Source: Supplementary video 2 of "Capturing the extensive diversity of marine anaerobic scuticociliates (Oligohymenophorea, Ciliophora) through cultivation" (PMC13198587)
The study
The authors collect sediments from low-oxygen marine and brackish sites, keep the small ciliates (scuticociliates) from them in culture, and describe them using live observation, silver staining, electron microscopy and 18S rRNA gene sequences.

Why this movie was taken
It is part of the description of living cells of one strain, SIP1E, isolated from beach sediment at Spiridonisos, Corfu, Greece. Cultures are non-clonal and also contain the original microbial community, including unidentified prokaryotes. The cells are untreated and unlabelled; there is no fluorescent marker, and colours carry no marker information. The paper describes live imaging by transmitted light with differential interference contrast at 40–1000×, with video from a Canon 80D camera; the exact settings for this movie are not given. Single panel; the first frame is at lower magnification than the last. No scale bar or clock is visible in the frames supplied, and frame interval and playback speed are not stated.

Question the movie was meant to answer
What do living cells of this strain look like, and how do they behave and move, if at all?

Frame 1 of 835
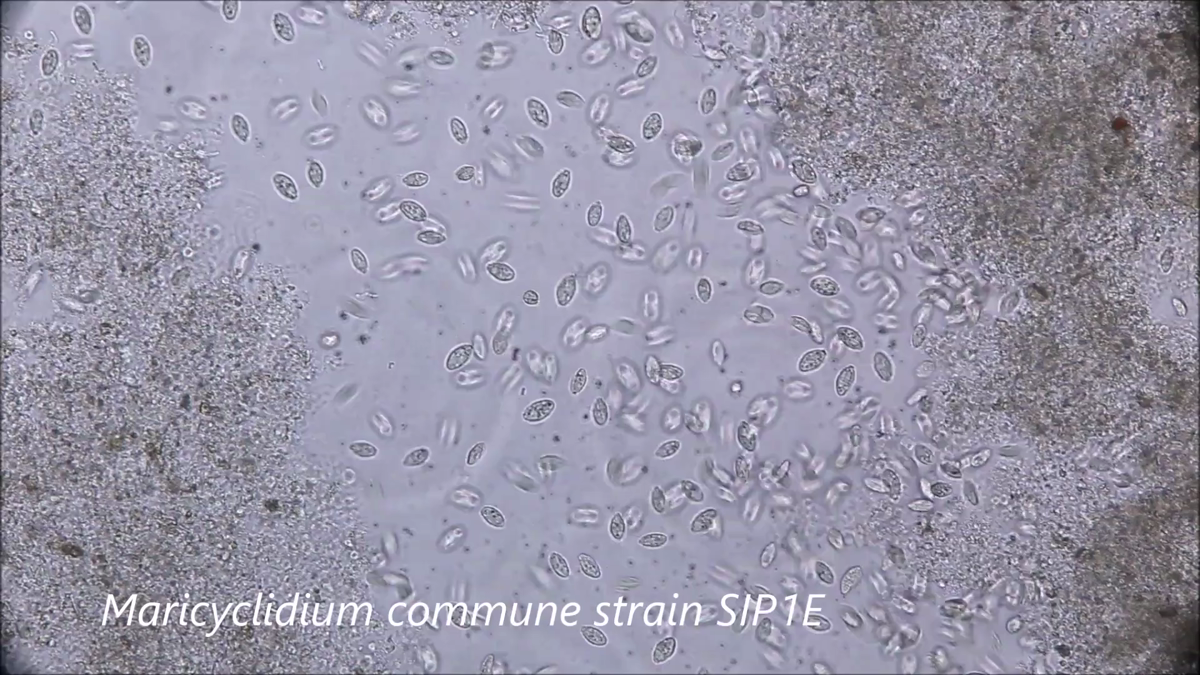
Dense, well-fed-looking *Maricyclidium* cells occupy the open fluid between granular mats, which are probably bacteria mixed with sediment and detritus from the culture. Each small oval body is a single ciliate. In scuticociliates generally, beating rows of body cilia drive swimming, while an undulating membrane and membranelles beside the mouth draw in bacteria, which are packed into food vacuoles. Many relatives alternate between hanging still to filter-feed and darting abruptly. Anaerobic ciliates typically gain energy by fermentation, often in hydrogenosomes, mitochondrion-derived organelles that release hydrogen; nothing here shows them directly.

The untreated culture lets us see how these cells look and whether they swim, rest or gather at food. Sharply outlined cells with granular interiors, plausibly food vacuoles and other inclusions, lie among doubled or smeared ones. That mixture would fit resting cells among swimmers, though defocus or frame blending could also produce it, so one frame cannot settle who is moving. Cells are most crowded along one mat margin, and a few occupy small clearings within the mat. They may be gathering to graze bacteria or to stay in low-oxygen water, but the mat could also simply confine them. Cilia are not resolved at this magnification.

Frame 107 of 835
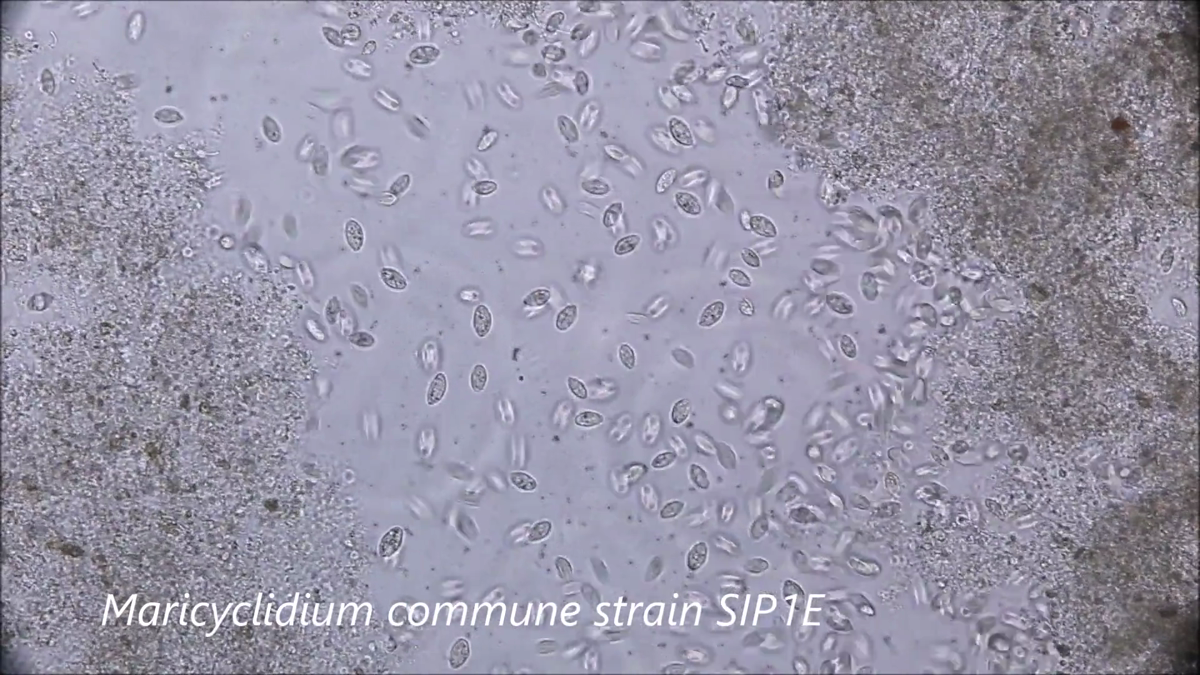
*Maricyclidium* cells alternate between holding station and relocating, so the population keeps reshuffling while the mats stay put. Near the crowded mat margin, a few sharply focused cells keep almost the same position and heading early in the interval, while others around them appear or vanish. One holds its place for roughly half the interval, then is gone. This favours rest-and-move behaviour over passive drift, which would carry neighbours together. Resting scuticociliates typically hold their body cilia stiff while the oral membrane pumps water for bacteria, and a burst of body-cilia beating then moves the cell. Neither cilia nor feeding is visible here.

The crowd along that margin persists although individuals change places, so cells probably return or linger there; food, low oxygen or simple obstruction remain possible causes. I would revise the earlier reading of doubled outlines: nearly all cells doubled together during a brief focus shift, so many such cells probably lie at other depths, and blur alone does not mark swimmers.

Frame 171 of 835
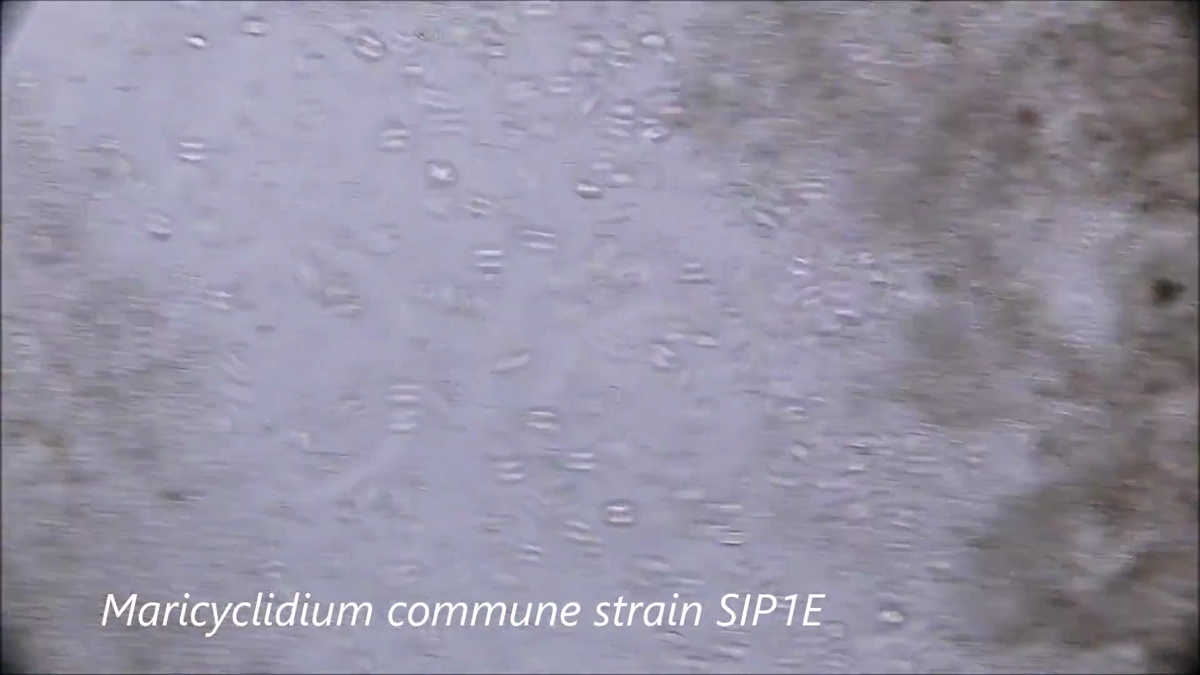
*Maricyclidium* cells keep exchanging places through most of this interval, while two in a small clearing inside the mat hold almost the same position and heading until the view moves. These two extend the evidence for long resting bouts: they could be feeding in place, as relatives do with the oral membrane beating and body cilia still, or simply be hemmed in by the mat.

Outside, cells at the mat edge are rearranged from sample to sample, yet a notch in that edge stays occupied by changing groups. Such turnover suggests that cells repeatedly arrive and pause there, probably for bacteria or low-oxygen water, although a blind pocket could also slow their exit. The mats and small dark specks stay put meanwhile, so flow carrying everything along is unlikely, though specks stuck to the glass would be a weaker test.

At the end, mats and cells streak and shift together as the stage moves; this is not a burst of swimming.

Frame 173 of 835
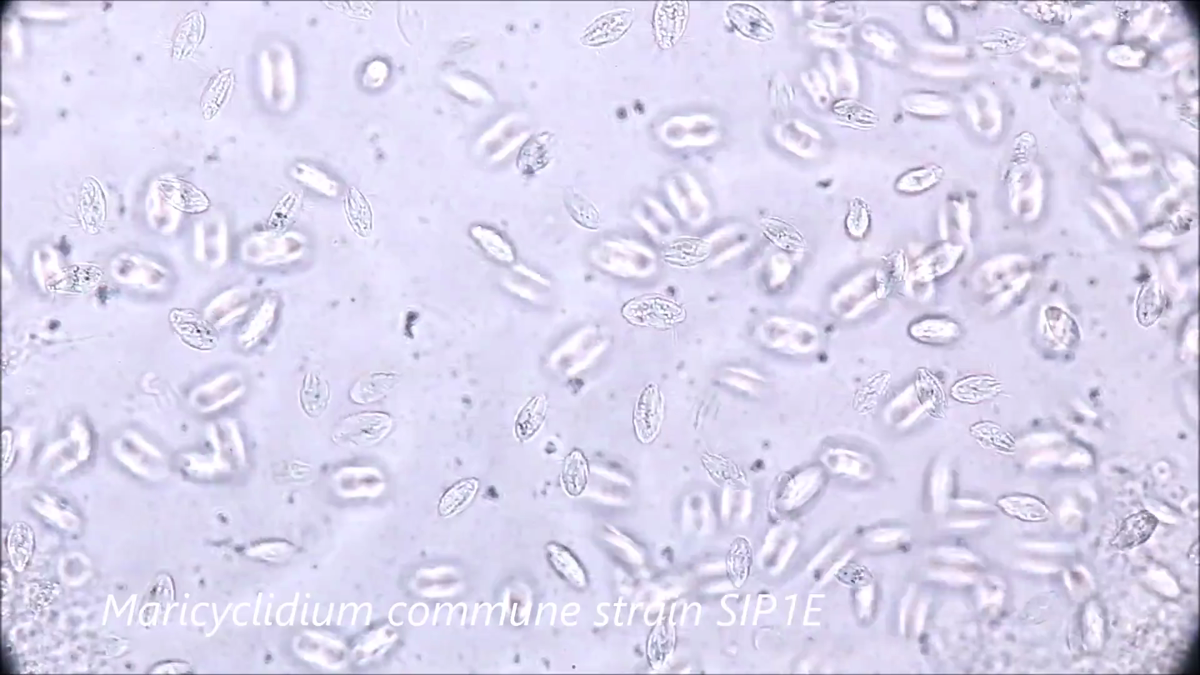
The higher-magnification shot that begins here shows *Maricyclidium* cells as slender ovals with narrowed ends, heading in all directions; the cut means no change of behaviour can be read across it. In the sharpest cells, fine lengthwise lines probably mark the ridged cortex and its rows of body cilia. Hair-like fringes on a few margins are plausibly cilia, perhaps held stiff as in resting relatives, but a still view cannot show whether they beat. Granular interiors fit food vacuoles and other inclusions, without identifying bacteria or hydrogenosomes.

Sharp cells lie beside or across doubled, blurred neighbours, so the population occupies several depths; this supports the earlier correction that doubling mostly reflects focus. Cells are also plentiful in open fluid here, so crowding is not confined to mat edges. Their mixed headings give no sign of a shared current or directed migration, though resting cells could point anywhere.

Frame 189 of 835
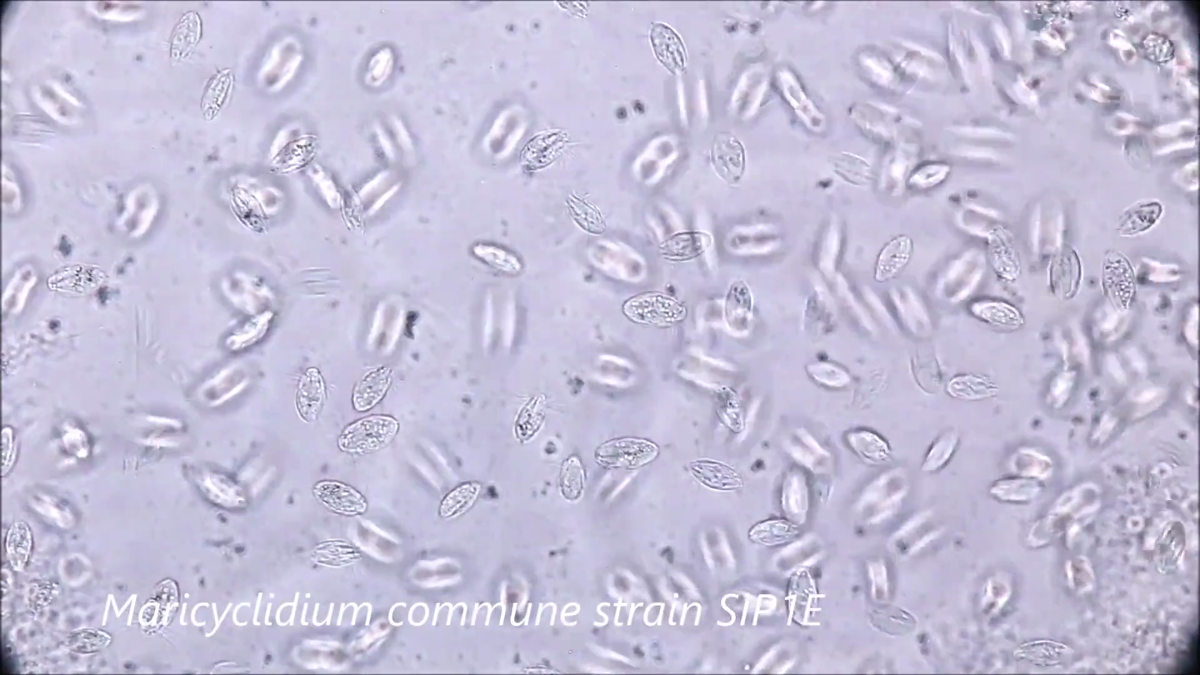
*Maricyclidium* cells here split into resters and darters, with long-parked individuals beside neighbours that leave between successive views. Several sharp cells in open fluid keep their place and heading throughout, so resting needs no mat to hem them in. Departures are mostly staggered, as if each cell starts its own run. In one trio, however, all three cells sit tight until near the end, then two leave within the same short step while the third stays, which could be a shared trigger or chance. Blurred swimmers had crossed over this trio shortly before without dislodging it. Fixed specks argue against flow or stage movement.

Some blurred, doubled cells also stay put, as expected for resters at other depths. I would refine the earlier correction, though: long parallel or curved streaks that come and go among stationary cells probably are fast swimmers, smeared during exposure or by frame blending.

Parked cells show straight, bristle-like fringes, consistent with body cilia held stiffly outward, as in resting relatives. The oral membrane may meanwhile be drawing in bacteria, but neither its beat nor food uptake is resolved.

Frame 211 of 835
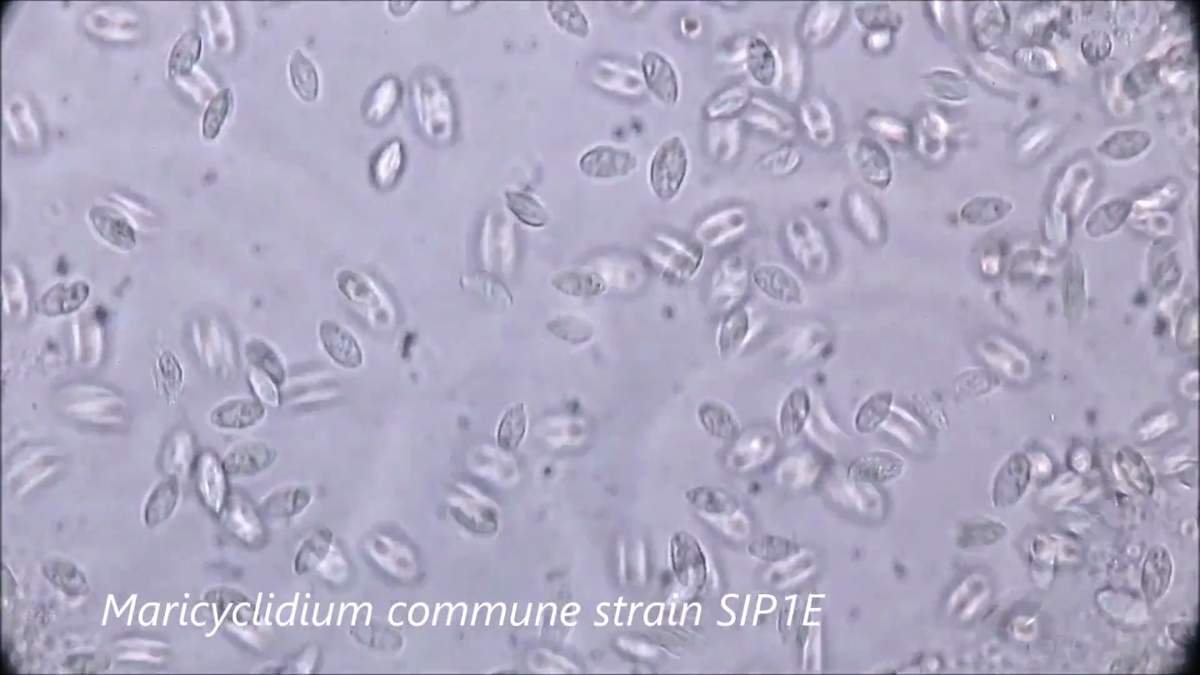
*Maricyclidium* cells keep turning over between rest and travel, and one departure looks collective. Two neighbours in open fluid hold place and heading throughout, moving only with the fixed specks when the view shifts slightly at the end. By contrast, a loose group of five resters empties within about four frames: one goes first and the other four follow, while a sharp cell just below them stays. A swimmer had passed beside the group shortly before, so its wake might have set them off. Yet swimmers crossed these same cells earlier without effect, and departures over the whole field do not bunch clearly more than independent starts would, so chance remains a good explanation.

Elsewhere, two granular cells resting side by side leave one after the other. New resters settle soon afterwards, including a trio that stays near the same spots, and other cells bunch where the group left. Curved smears between resters suggest arcing runs.

Such stop-and-go behaviour would let a filter feeder sample fresh water between feeding bouts; feeding itself is not visible. Nearly all sharp cells darken and lose fine detail together, pointing to changed focus or illumination rather than altered vacuole contents.

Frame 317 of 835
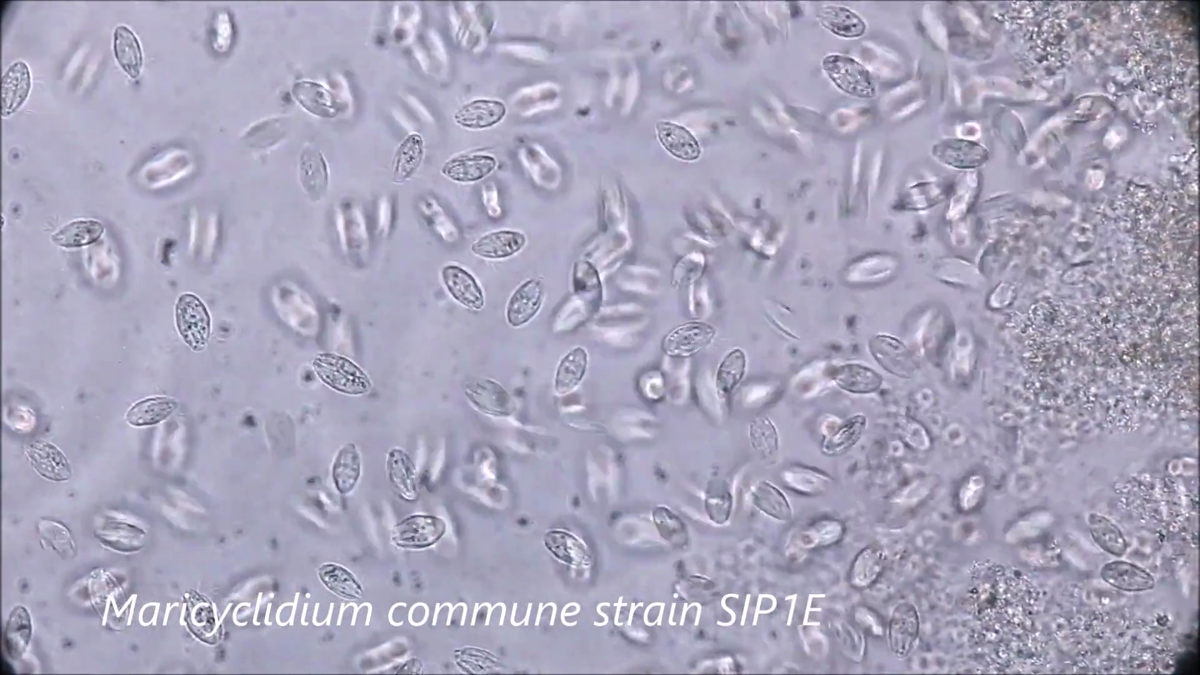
*Maricyclidium* cells rest and relocate here as they did in open water, now beside mats reached by moving the stage, so turnover can be judged only once the view settles. At least five cells in open fluid, slender and plump, sharp and blurred, then keep place and heading for the remaining thirty or so frames, while others come and go between them. Long rests are therefore common at more than one depth. Their steady headings among passing swimmers suggest active station-keeping or loose contact with a surface rather than drift.

At the mat border, cells rearrange repeatedly while the mat stays fixed, again suggesting brief visits rather than attachment. Visible cells line the corner between two mat faces and enter the thin, loose fringe or clearings, but few appear in the dense interior. Packed material probably obstructs them, though its opacity could hide cells. The fringe may offer loose bacteria to filter, yet plentiful resters in open fluid argue against strict dependence on the mat.

Interior granules are crisp again in many cells, supporting the earlier view that their fading was optical. Their number and roundness fit food vacuoles among other inclusions, but no uptake is visible.

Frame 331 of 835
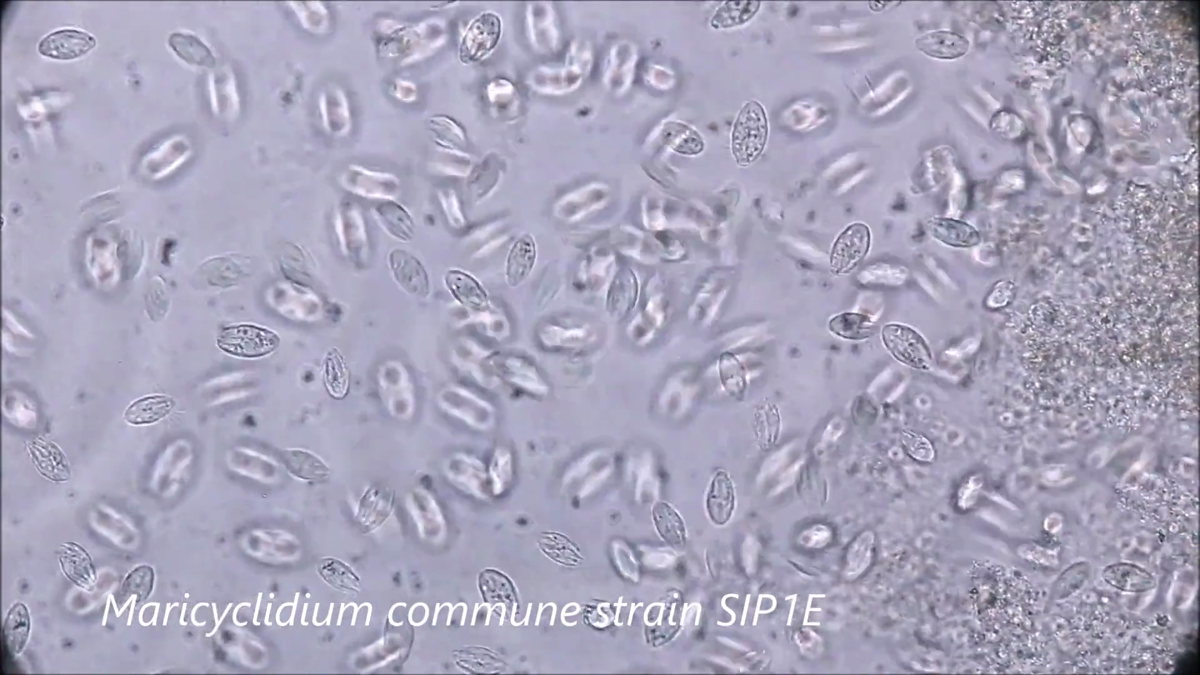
*Maricyclidium* cells now show both ends of a resting bout: a swimmer stops abruptly and holds its spot, and a neighbour soon leaves. In open fluid beside the mat, two plump, granular cells that had been parked depart one after the other. Within a few frames, two similar cells appear nearby, first as faint or streaked outlines and then sharp. The lower one keeps place and heading to the end; the upper one holds for only about four frames before fading out of its spot, so bout length varies between neighbours. They could be the same individuals after a short hop, since runs are too fast to follow. A cell rising into focus could look similar, but the streak just before one arrival favours a stop.

In *Paramecium*, ion channels in the cilia control the direction and speed of their beat (PMC8964087), so a quick electrical switch may underlie the stop. Straight bristles are clearest on a slender cell that rests throughout, fitting body cilia held stiff during a long stay and perhaps freeing the oral membrane to filter bacteria. The plump cells may be better fed, nearer division, or simply seen from another side.

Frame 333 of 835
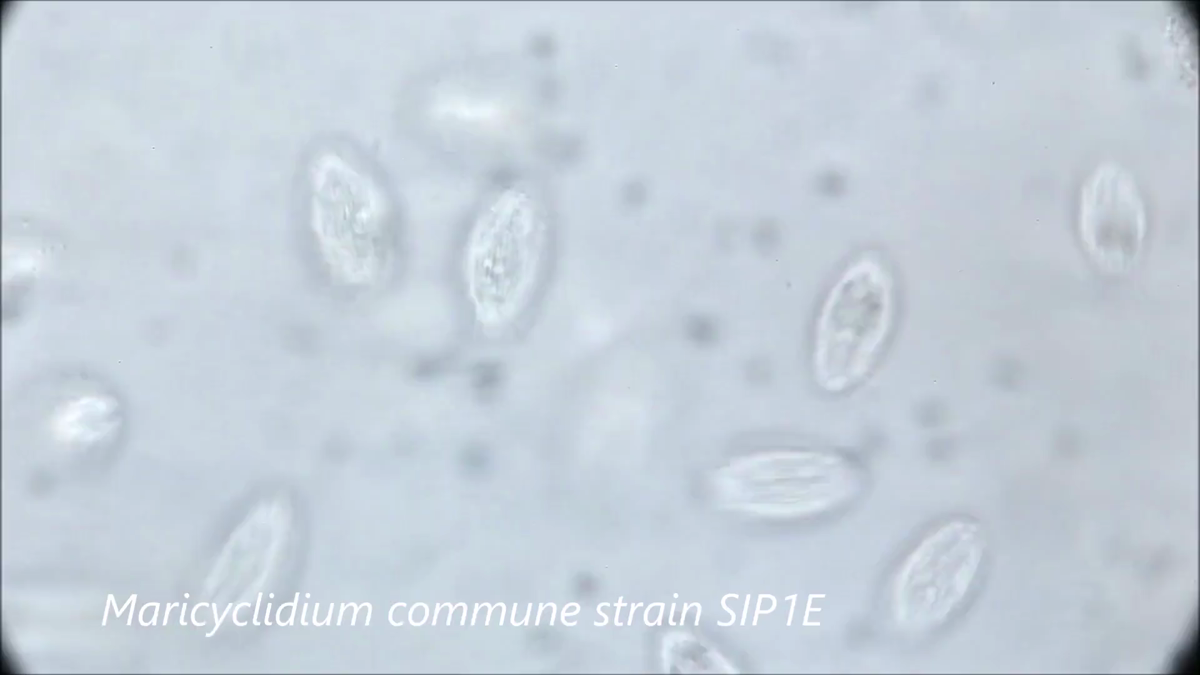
*Maricyclidium* cells now appear at still higher magnification after another cut, so the emptier field says nothing about dispersal and no individual can be followed across it. With only the start of this shot in view, resters cannot be told from swimmers.

The closer view adds anatomy. One cell lying lengthwise shows several pale lines running from end to end, strengthening the earlier reading of a ridged cortex. In scuticociliates, body cilia arise in lengthwise rows, so this architecture would let coordinated beating push the cell along its long axis.

Inclusions differ between neighbours: one cell holds a dusky patch toward one end, another has dark and pale bodies spread through much of its interior, and others look mostly pale. These could be food vacuoles at different stages of filling or digestion, but focal depth and orientation would also produce such differences. Bright halos suggest imperfect focus, so the lack of visible cilia or an oral membrane does not mean they are absent or still.

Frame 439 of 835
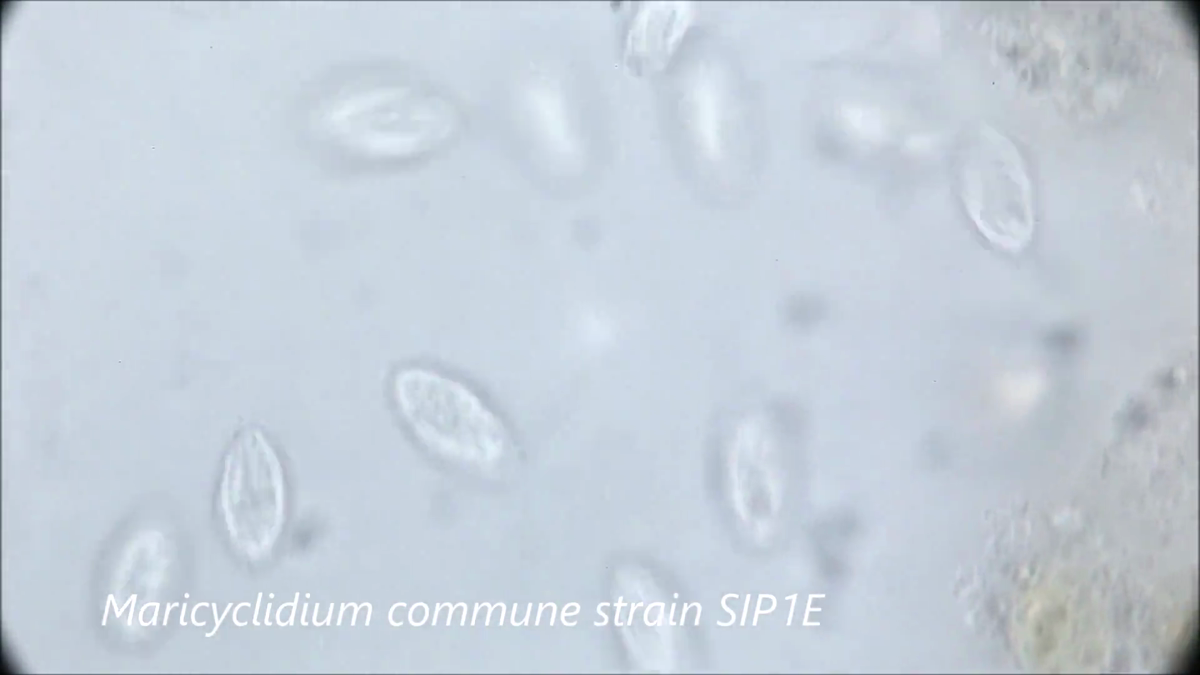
*Maricyclidium* cells mix long rests with rapid turnover here too, while the background specks hold still. Most blurred cells change place within a few frames, but several sharp ones park. Near the middle, one cell leaves early; another arrives at almost the same spot, swings upright over about four frames and then stays for some twenty-five. After it leaves, a neighbour parks close by for nearly as long. A cell partly in view at the lower edge rests for about forty frames before it too is gone. Another creeps about a body length over several frames and then stops, so slow shifting occurs as well as darting. The bouts are comparable with those at lower magnification, so resting is not confined to crowded or dimmer views.

Some cells briefly show short, compact, bright profiles, probably ovals seen nearly end-on, so headings vary in depth as well. Others lying flat show strong lengthwise ridges converging at narrowed ends, which supports the ridged-cortex reading. Ciliary beat remains unresolved.

Late in the interval the specks shift together as mats enter view, so the stage moved and the cells did not migrate to the mats.

